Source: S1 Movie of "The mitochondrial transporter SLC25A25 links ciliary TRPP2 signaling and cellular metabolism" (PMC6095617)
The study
The authors look for components that act with the ciliary calcium-permeable channel TRPP2 (called Amo in flies), using a genetic screen of male-sterile Drosophila melanogaster lines scored for sperm production, motility and storage in the female after mating, followed by work in zebrafish and cultured cells.

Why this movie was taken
It is a reference recording for the fly part of the study. It shows live sperm inside the seminal receptacle, a sperm storage organ of the female. The sperm carry Don Juan-GFP (djGFP, green), a mitochondria-associated fusion protein found along the whole sperm tail; they are otherwise wild type, so no mutant is shown. Single panel, green fluorescence on black, after an opening title card. The printed label gives 9 frames/s, real time; there is no running clock, and the total duration is not stated. Scale bar 20 µm (printed as 'µM').

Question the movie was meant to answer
What do otherwise wild-type sperm look like inside the female's seminal receptacle, and how, if at all, do they move there?

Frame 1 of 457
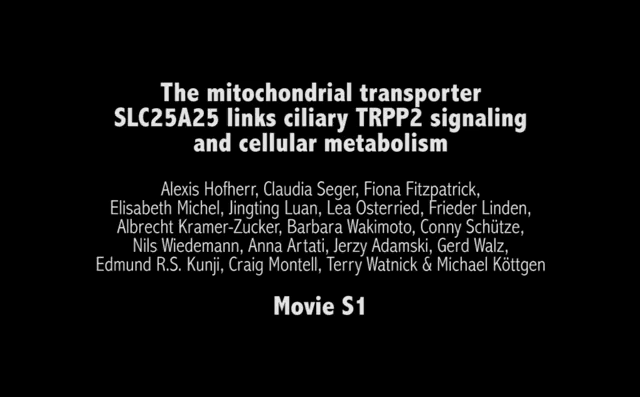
A fly sperm is an extremely long cell, about 1.9 mm in *D. melanogaster*, and nearly all of it is a flagellum whose dynein motors slide microtubules to make bending waves. Two fused mitochondrial derivatives run beside the axoneme, so Don Juan-GFP, which associates with them, should trace the whole tail and report its shape and beating, but not calcium or energy state. After mating, sperm travel from the uterus into the seminal receptacle, a narrow, coiled tube with a muscular wall, where they remain until used for fertilization.

Earlier work showed that sperm lacking Amo, the fly TRPP2 channel, still swim and are transferred but largely fail to reach the storage organs. Calcium entry through Amo is therefore thought to tune the flagellar beat needed for storage. The title card names a mitochondrial carrier, SLC25A25, as a link between that channel and metabolism; this recording tests neither, but supplies the baseline of otherwise wild-type sperm already in the receptacle.

No sperm are visible yet, only the card, so their state is unknown. The point to watch is whether stored tails lie still or carry travelling bends, and whether any movement comes from the sperm themselves or from contractions of the receptacle wall.

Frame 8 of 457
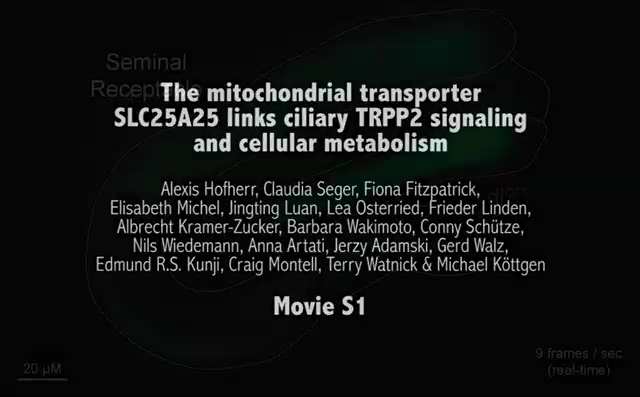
The stored sperm are coming into view inside a seminal receptacle that folds back on itself. A thin line, apparently added by the authors, traces the folds of the tube, and the djGFP signal lies within it as elongated bands along its limbs. This fits tails gathered in the lumen and running roughly along its axis. The rising brightness is only the title fading out, so it says nothing about sperm arriving or GFP changing.

By the scale bar, the whole field is only about 250 µm wide, so a 1.9 mm sperm would be roughly seven times longer than the view. Each tail must therefore follow the tube through several bends, fold back on itself, or extend beyond the field. The signal is strongest in one limb, probably because more tails lie there or that fold is nearer the focal plane. Single tails are not yet resolved, so beating cannot be judged.

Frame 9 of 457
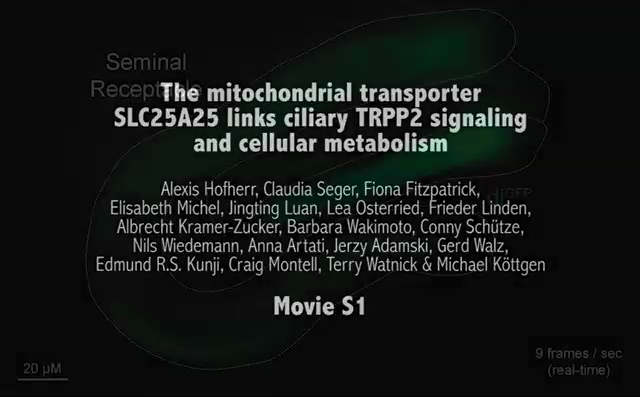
The stored sperm show no detectable change over this single-frame step. The djGFP-labelled tails still lie in the same limbs of the folded receptacle, strongest in the same middle limb, with weaker signal in the neighbouring limb and around the broad bend. Signal in more than one limb suggests that sperm occupy a good length of the tube rather than one pocket. The overall brightening is still the title dissolving, not more sperm or more GFP.

The receptacle outline is unchanged too, but because it appears to be a drawn line, its stillness cannot rule out contraction of the muscular wall. Individual flagella remain unresolved, so a quiet bundle and a beating one would look alike here.

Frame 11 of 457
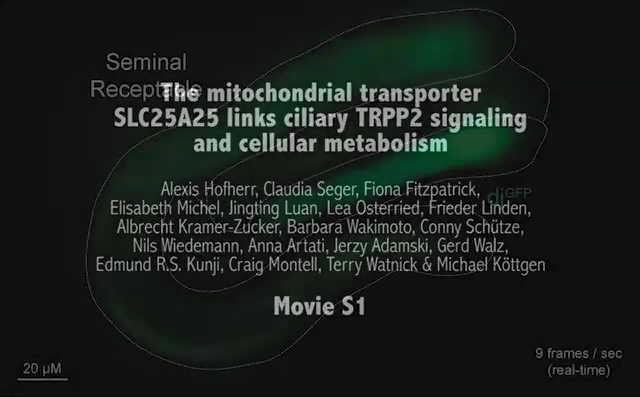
The sperm have not visibly moved or redistributed. The djGFP-labelled tails keep the same positions in the receptacle's limbs, and the signal rises everywhere together as the title dissolves, so nothing here indicates sperm arriving or beating.

The clearer view does show how the tails sit in the organ. In the upper limb and in the brightest one, the labelled mass runs lengthwise but stops short of the traced outline at the turn. That margin is probably the receptacle's own wall, an epithelium wrapped in muscle and carrying no djGFP, with the sperm confined to the narrower lumen inside. Alternatively, the tube may curve out of focus there, or that stretch may hold few sperm. The fold between these two limbs is almost dark, which has the same possible explanations. A smooth glow without separate filaments would fit many tails packed side by side, though blur and the fading card could also hide individual flagella.

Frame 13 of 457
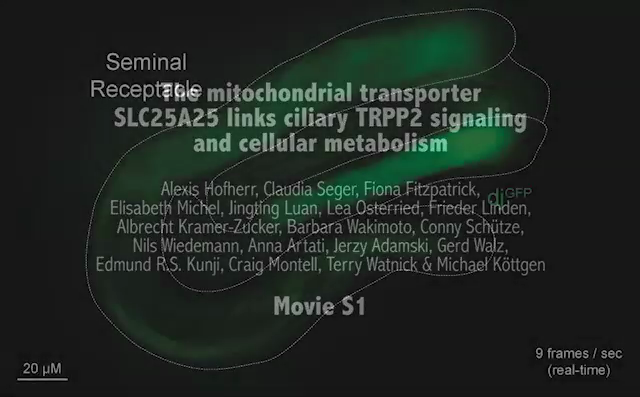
The stored sperm show no clear movement over this short interval. The djGFP-labelled tails keep their places in the receptacle's limbs, and their signal still brightens everywhere together as the title dissolves.

The clearer view adds a detail at the broad bend, where the tails form a faint, narrow band curving near the outer side of the tube while the inner side stays dark. Long, springy flagella resist bending, so a bundle led round a curve would probably press toward the outer wall, where the turn is gentlest. A sloping focal plane or a lumen lying off-centre could give the same pattern. In the brightest limb, by contrast, the signal fills much of the tube's width, which fits a thicker bundle there or better focus.

At the printed 9 frames/s, two frames span only about 0.2 s. Fast beating could pass unseen in such a blurred mass, so this does not show that the sperm are still.

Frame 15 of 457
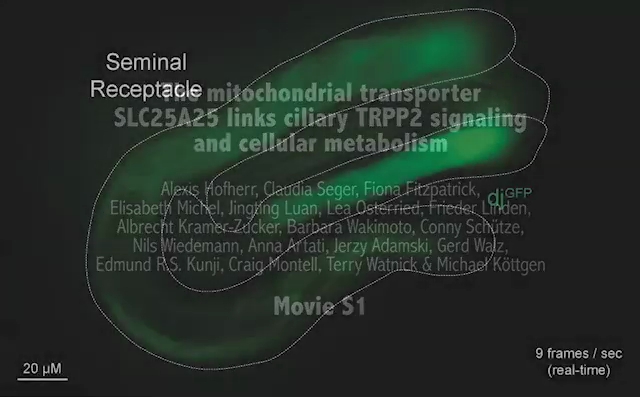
The stored sperm hold their places over this roughly 0.2 s step, with no tail or bundle visibly shifting as the title continues to fade. What emerges is how unevenly the tails fill the receptacle. In the upper limb the djGFP signal is patchy, with a brighter region near the turn and a smaller one beside it, so the earlier description of a smooth glow holds less well there. Because djGFP runs along the whole tail, such patches probably mark places where more tails overlap or loop back through the focal plane, rather than sperm heads or locally active mitochondria.

Faint signal also reaches into the lowest limb beyond the broad bend, which suggests that tails continue through that turn, although out-of-focus light could contribute. If the flagella are beating, these patches should change shape or travel along the tube once the card clears, whereas a still mass would keep them fixed.

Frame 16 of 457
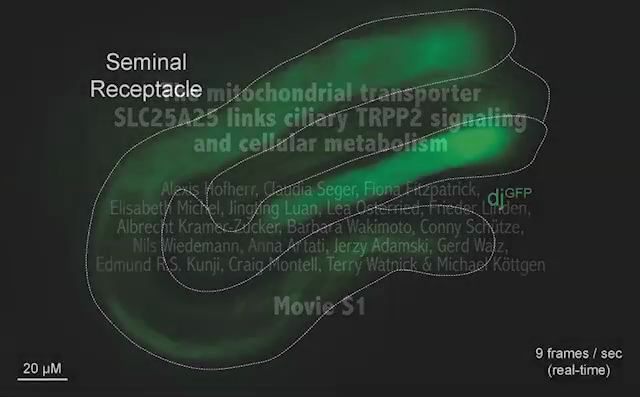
The stored sperm show no clear displacement over this single step, about 0.1 s if each movie frame is a newly recorded one. The thick bundle in the brightest limb keeps its edges and its blunt end near the turn, and the djGFP signal strengthens across the limbs as the title fades, including the faint tails beyond the broad bend.

The only hint of change is in the upper limb, where the small patch beside the brighter region near the turn looks softer and blends more into the surrounding tails. Beating flagella could do this by sliding overlapping loops apart or out of focus, but the dissolve and video compression could smear such a faint patch too, so it does not yet count as sperm movement. A patch that keeps reshaping once the card has gone, while the bundle stays in place, would point to flagellar beating rather than transport along the tube.

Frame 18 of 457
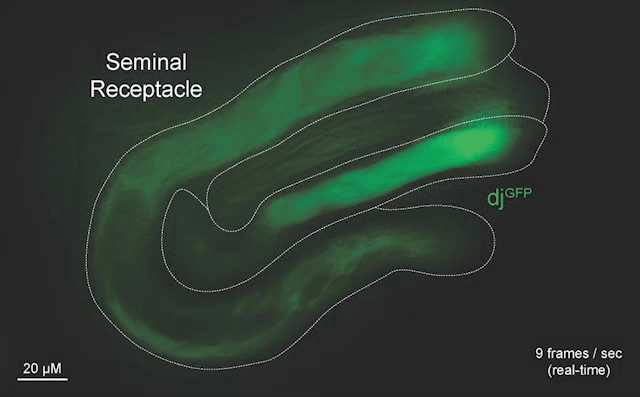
The card has now cleared, and the stored sperm prove to be arranged differently from one limb to the next. Beyond the broad bend, the djGFP-labelled tails form wavy, crossing strands with dark gaps, as expected if long flagella are looser there and free to bend. In the brightest limb they remain a dense mass, probably too tightly overlapped or too blurred to separate. The fold between the two brightest limbs is not empty of signal, as it had seemed under the title: faint, nearly parallel streaks run lengthwise there. They could be sparse tails, but wall tissue lit by the neighbouring sperm would look the same. Tails should shift as they beat, whereas wall tissue should keep its pattern.

The wavy strands beyond the bend could be flagellar waves caught at one instant, or simply slack loops of resting tails. They sharpened just as the overlay vanished, so their appearance is not movement, and the main bundles kept their positions. The lowest limb is now a good place to look for beating: travelling waves should shift its strands and gaps from frame to frame.

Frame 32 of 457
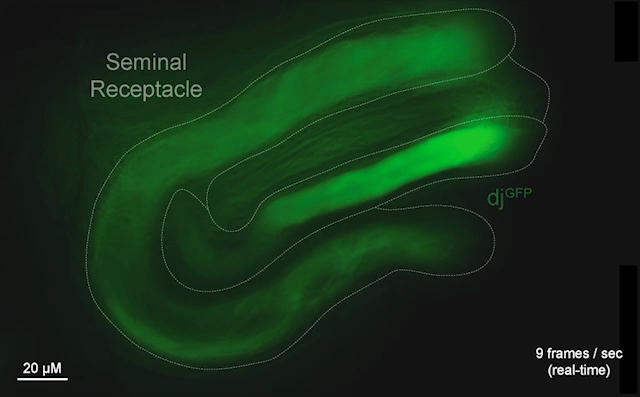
The stored sperm are probably already beating beneath a dissolving still. The djGFP-labelled bundles stay in the same limbs of the receptacle, and none advances along the tube, but their finer texture changes. In the lowest limb, the crossing strands and dark gaps hold almost unchanged at first, then soften and fill in as the labels and outline fade. The fold between the two brightest limbs keeps its lengthwise streaks.

This looks like an annotated still giving way to the live recording, so the general brightening is not more GFP or more sperm, and the stillness in my earlier notes does not count as evidence that the tails were quiet. As the live picture gains weight, faint folds creep in one direction: round the inner bend toward the brightest limb, and along that limb toward its blunt end. A fade between two fixed pictures should shift detail in no consistent direction, so moving tails fit better, although the folds are still weak. The signal around the inner bend also shows that tails continue beyond the far end of the brightest bundle.

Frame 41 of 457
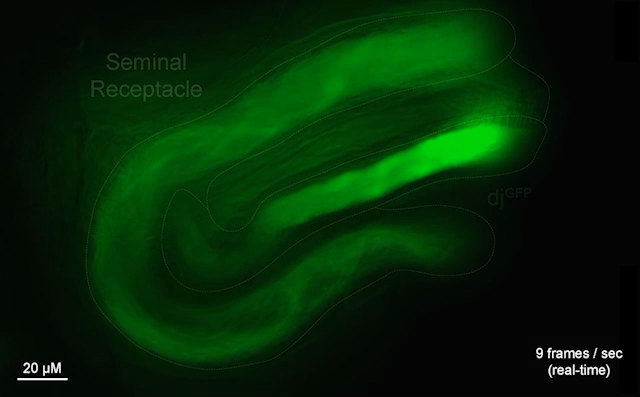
The packed sperm are now clearly beating, and their bends travel in set directions. In the brightest limb, the djGFP-labelled tails go from smooth, lengthwise streaks to oblique bands with a scalloped edge, and these bands creep toward the blunt end. Around the inner bend, tails form short folds that pass toward this same limb. In the upper limb, a slanting fold runs roughly 20 µm toward the broad bend in about a second. Bending waves that neighbouring flagella share, because they are pressed together, would pile tails up into moving bands like these.

The bundle's blunt end does not advance, so waves passing through a mass that stays put fit better than movement of the whole mass along the tube. A wall contraction should shift or narrow the whole bundle, and neither is evident. The general brightening is still the fade. The signal around the inner bend changes shape as the bundle does, so tails do continue there, in a tighter and dimmer part of the tube.

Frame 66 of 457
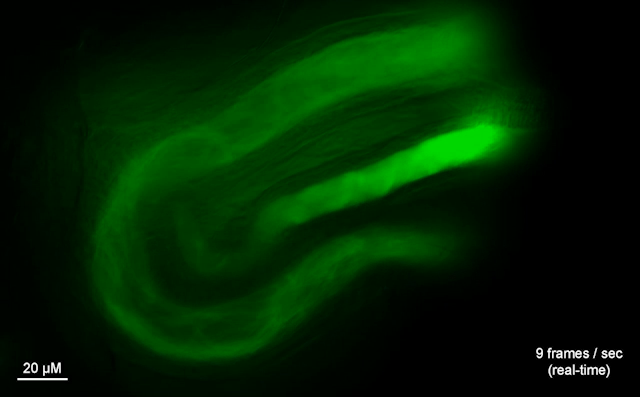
The stored sperm are actively beating: with the overlay gone, the djGFP-labelled tails keep rearranging for almost 3 s while the limbs they fill stay put, and their bends travel. In the brightest limb, oblique bands pass toward the blunt end at about 10 to 13 µm/s. Around the inner bend, folds run toward this limb at about 8 µm/s, one every 2 s or so. In the upper limb, folds edged by rounded dark gaps pass toward the broad bend, and one gathers into an arched loop where the tube starts to curve. Dynein-driven bending shared by neighbouring tails would move such folds through a mass that stays in place. A wall contraction should squeeze whole limbs, and none narrows clearly.

A fast beat sampled too slowly can mimic slow waves, but the folds keep their irregular shapes from one frame to the next, which makes that unlikely here.

The fine lengthwise streaks in the fold between the brightest limbs hardly change while the tails beside them move, so they are more likely wall tissue lit by neighbouring sperm than tails, although quiet tails remain possible.

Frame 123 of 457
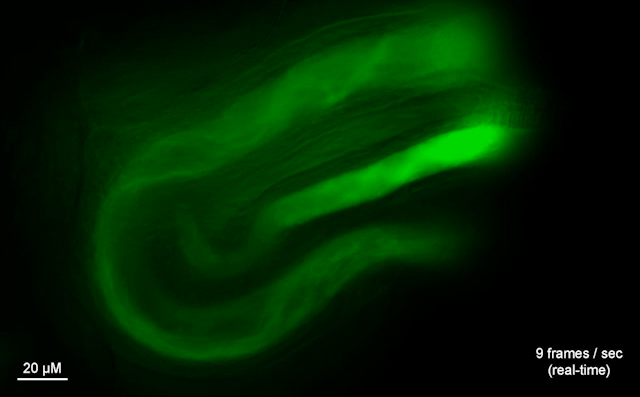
The stored sperm keep beating for another 6 s or so, and the waves in the upper limb briefly run backward. After the arch at the broad bend opens out, tails midway along the upper limb separate into rounded loops. The edge of the largest loop then creeps away from the bend, back toward the turn, by roughly 25 to 40 µm in 2 to 3 s. It breaks up, and slanting folds then pass toward the bend again at about 10 µm/s. At the bend, tails gather into a narrow band that crosses the tube and hugs its outer side. Long flagella sliding past one another in a roomy lumen could widen such a loop without moving the whole mass, and the limbs stay put.

The dense bundle does not reverse. One oblique fold keeps its shape while it shifts roughly 10 µm toward the blunt end over the last 2 s, which is hard to explain by a fast beat that is sampled too slowly.

The streaks between the brightest limbs stay fixed, and fine cross-stripes lie beside the blunt end. The cross-stripes fit the circular muscle that wraps the receptacle (PMC10847118). The lengthwise streaks run the other way and may be folded epithelium or its lining.

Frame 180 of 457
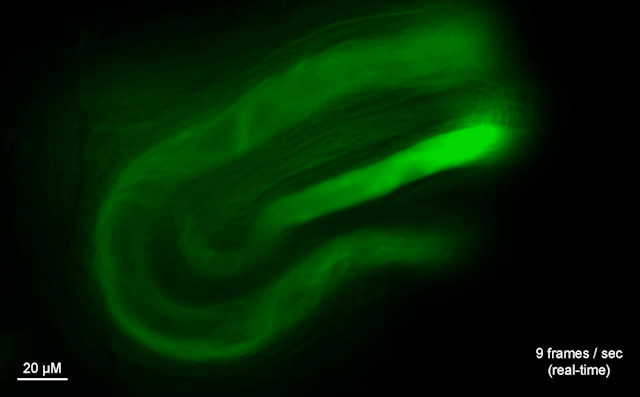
The stored sperm keep beating for another 6 s or so, and bends now travel one way in each limb where they can be followed. In the upper limb, slanting folds of djGFP-labelled tails pass toward the broad bend. One of them moves about 35 µm in a little over 4 s, roughly 8 to 9 µm/s, with rounded gaps opening beside it, and ends as a narrow band across the lumen. Neighbouring flagella bending together could pass such a fold along while the mass stays in place, although a few tails sliding through could look similar.

In the dense bundle, successive oblique folds run toward the blunt end at about 11 to 13 µm/s. Around the inner bend, folds follow one another toward this limb at about 10 µm/s. The two stretches share a direction, so waves probably pass from the bend into the bundle, although I cannot follow one fold across.

Around the broad bend, the crossing band disperses and tails separate into an outer band and a fainter inner arc. Outer crowding is therefore not a fixed result of stiffness: moving tails can redistribute across the lumen. The limbs keep their width, so wall contraction is still not evident.

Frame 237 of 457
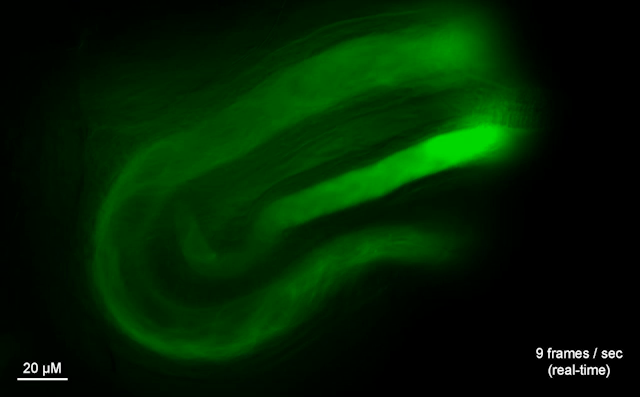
The stored sperm keep beating for another 6 s or so, and the waves settle into a regular rhythm around the inner bend. There, sharp creases of djGFP-labelled tails follow one another toward the dense bundle about every 1.4 s at about 11 µm/s, spaced about 15 µm apart. In the dense bundle, oblique folds keep moving the same way at about 13 µm/s, up to the blunt end. The signal saturates there, so whether the most packed tails also bend cannot be judged.

In the upper limb, the narrow crossing band is gone within about 1 s, and later folds move toward the broad bend, some nearly 30 µm in about 3 s. Tails arch across the bend's entrance, smooth out there, and arch again by the end. Arriving waves probably feed these arches, and flagella may buckle most readily where the tube starts to curve, so the site recurs.

In the lowest limb, a distinct crossing fold loosens into wavy strands, so movement also reaches tails beyond the bend, but no direction stands out. The limbs show no clear squeezing, so wall contraction does not explain the waves.

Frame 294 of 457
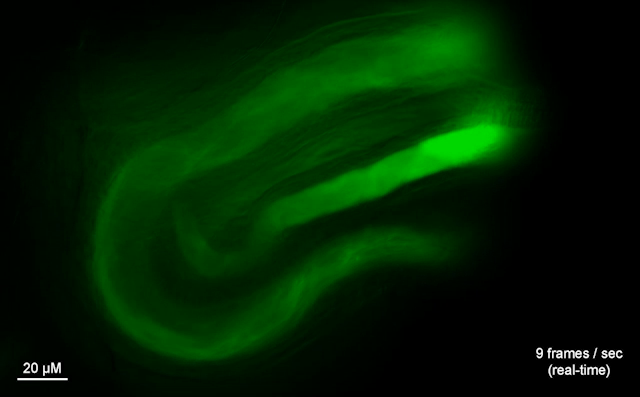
The stored sperm keep beating for another 6 s or so, with waves still moving one way through each limb while the bundles stay in place. The arch at the entrance to the broad bend comes apart and briefly re-forms. By the end, the djGFP-labelled tails spread diffusely across that part of the tube, so the arch is a recurring posture and not a fixed loop. Midway along the upper limb, folds continue toward the bend.

In the dense bundle, tails lie almost smooth after about 2 s. An oblique fold with a bulging edge then forms midway and moves toward the blunt end. In the last half second, a new fold forms behind it, where the first one began. Each fold travels the same way, at about 13 µm/s, so this limb carries a repeating wave.

Around the inner bend, creases pass toward the dense bundle about every 1.3 s, a little more often than before. The short crescent there becomes a longer, smoother arc and then a crescent again as each one passes, so a focus change is not needed to explain it. The packed end barely shifts and no limb narrows, so wall squeezing remains unsupported.

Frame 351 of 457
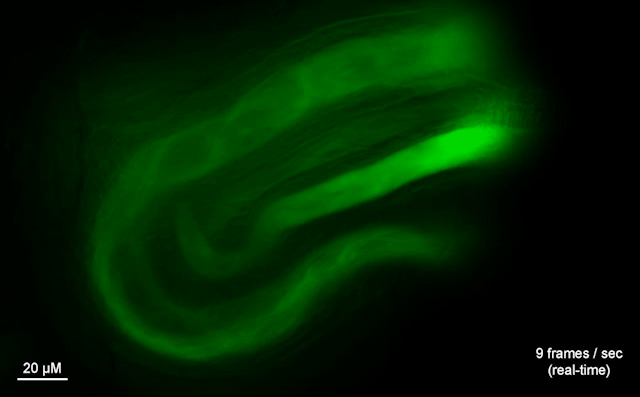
The stored sperm keep beating for another 6 s or so, and the waves are now at their fastest in the dense bundle and the inner bend. Folds run along the bundle toward its blunt end at about 17 µm/s, and around the inner bend at about 13 µm/s, one about every 1.2 s. Faster dynein cycling or looser contact between tails could speed them up, but nothing here reports either.

In the upper limb, after about 1 s the smooth djGFP-labelled mass folds midway along the limb. The fold then moves toward the broad bend, covering roughly 40 µm in about 4 s, and ends beside a rounded loop at the bend's entrance while new folds follow behind it. The loop itself hardly moves for 2 to 3 s, so waves seem to stall where the tube curves. Many insect sperm are known to combine slow, large waves with fast, small ones. These folds may be the slow kind, shared by neighbouring flagella.

Around the broad bend, tails separate into outer and inner bands that persist for several seconds, showing again that they redistribute across the lumen. The limbs themselves do not narrow.

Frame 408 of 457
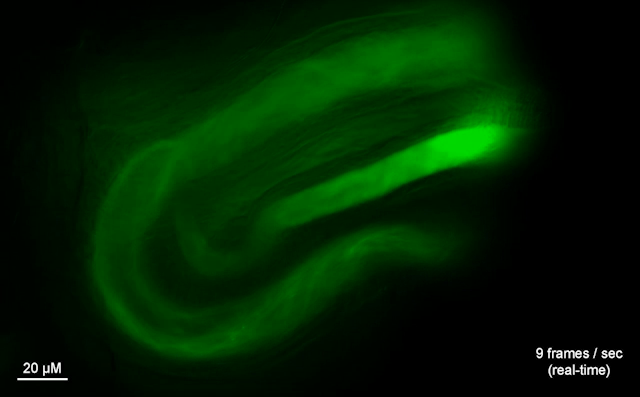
The stored sperm keep beating for another 6 s or so, and bends again pass along the upper limb toward the broad bend. The djGFP-labelled fold that had just formed midway along that limb shifts roughly 10 µm that way in the first second and continues over the next, before it blurs. Another fold comes in from the turn and advances about 40 µm in 3 s, then stalls for a second or two, so the waves do not travel at one steady speed. At the bend's entrance, a fold creeps at only about 3 µm/s, far slower than those behind it. An arch then forms there and is sharp by the end. Waves that slow at the curve would be expected to pile tails up in this way.

In the dense bundle, oblique folds keep running toward the blunt end at about 18 µm/s, so crowding does not stop waves from passing. The packed end stays put, but its signal is saturated, so bending inside it would be hidden.

By the end, tails line both sides of the bend, leaving a dimmer core, probably because beating flagella spread into loops against the wall. No limb narrows, so the sperm's own motors remain the best explanation.

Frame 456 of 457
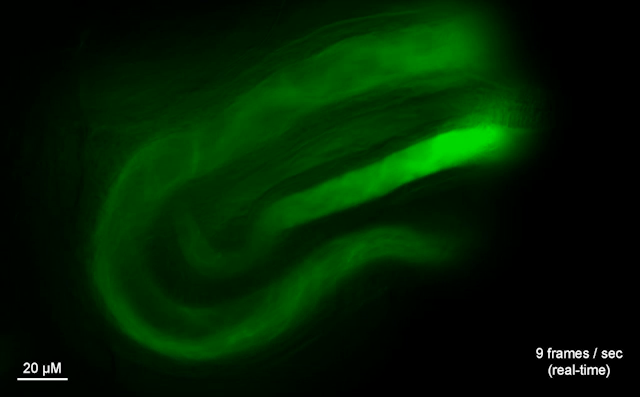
The stored sperm keep beating to the end of the recording, about 5 s more, and stay in the same limbs. The arch of djGFP-labelled tails at the broad bend's entrance loosens within about 2 s, while a fold midway along the upper limb moves toward it. A new arch forms at the entrance and ends as a narrow band across the lumen, with another slanting fold behind it. This repeats the earlier sequence and fits slow waves that arrive and pile up where the tube curves, although single folds are hard to follow right into the arch.

The inner band of tails in the bend mostly disperses, so lining both walls was a passing arrangement. In the dense bundle, tails smooth out and then become scalloped again, with folds still running toward the blunt end at about 15 µm/s.

Stored wild-type sperm are therefore motile, and their bends travel in a set direction along each well-resolved limb, without visible advance of the bundles. The waves recur at well under 1 Hz, whereas the fastest freed wild-type tails beat at 12 to 13 Hz (PMC9915733), so each wave is probably shared by many tails. Nine frames per second is too slow to show that faster beat, and djGFP reveals nothing about calcium or metabolism.

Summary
*Drosophila* sperm are very long cells, mostly flagellum, in which dynein motors slide microtubules to make bending waves. Don Juan-GFP follows the mitochondria along each tail, so it shows where tails lie and how they bend, but not calcium or metabolism. Times assume 9 frames/s throughout.

At first, a title card and an annotated still show tails filling the limbs of the folded seminal receptacle. From about 2 to 5 s the still dissolves into the live recording, where tails are already moving. They keep beating until the end, near 51 s, and their bends travel in set directions. Around the inner bend, folds pass toward the dense bundle at about 8 to 13 µm/s, one every 2 s early on and every 1.2 to 1.4 s later. In the dense bundle, folds run toward the blunt end at about 10 to 18 µm/s. In the upper limb, folds pass toward the broad bend, mostly at about 8 to 20 µm/s, except for one reversal between roughly 9 and 12 s. They slow near the bend, where arches repeatedly form and loosen. In the lowest limb, tails shift without a clear direction. The bundles do not advance and no limb visibly narrows, so flagellar beating explains the motion better than squeezing by the wall.

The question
Stored wild-type sperm lie as lengthwise bundles that differ in packing between limbs, and they are motile. Neighbouring tails bend together, and slow waves travel one way along each well-resolved limb without visible net transport of the mass. The movie answers the question well for arrangement, persistent motion and wave direction. Frames 104–128 show a fold moving along the dense bundle, frames 141–187 one moving along the upper limb, and frames 226–256 the regular waves at the inner bend. Frames 1–18 are no evidence of quiet sperm. Individual tails are not resolved and 9 frames/s is too slow for their own beat, about 12 to 13 Hz in the fastest freed wild-type tails (PMC9915733). Beat frequency and single-sperm travel therefore stay open.

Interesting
1. The shared waves recur at well under 1 Hz, more than ten times slower than the fastest beat of freed tails. They could be the slow component of a double wave, or a collective mode of many tails. Confidence in the slow waves is high, because single folds keep their shape over many frames; confidence in either cause is low. Recording above 100 frames/s with a few sperm carrying a second label would separate them.

2. Waves slow, and sometimes stall, where the upper limb enters the broad bend, and arches recur there. The pattern is clear, but its cause is a guess: curvature or a wider lumen may make tails buckle. Comparing receptacles of different shape, or sperm in straight and curved microchannels, would test this.

3. Waves run round the inner bend toward the dense bundle and along it to the blunt end, while in the upper limb they run away from the turn. If these limbs are joined out of focus, one direction would hold along the tube. Sperm are known to lie with their heads toward the proximal receptacle (PMC10847118), so shared orientation could set it. This is a guess; labelling heads and tails in one recording would test it. Motion inside the packed end is hidden by saturated signal.

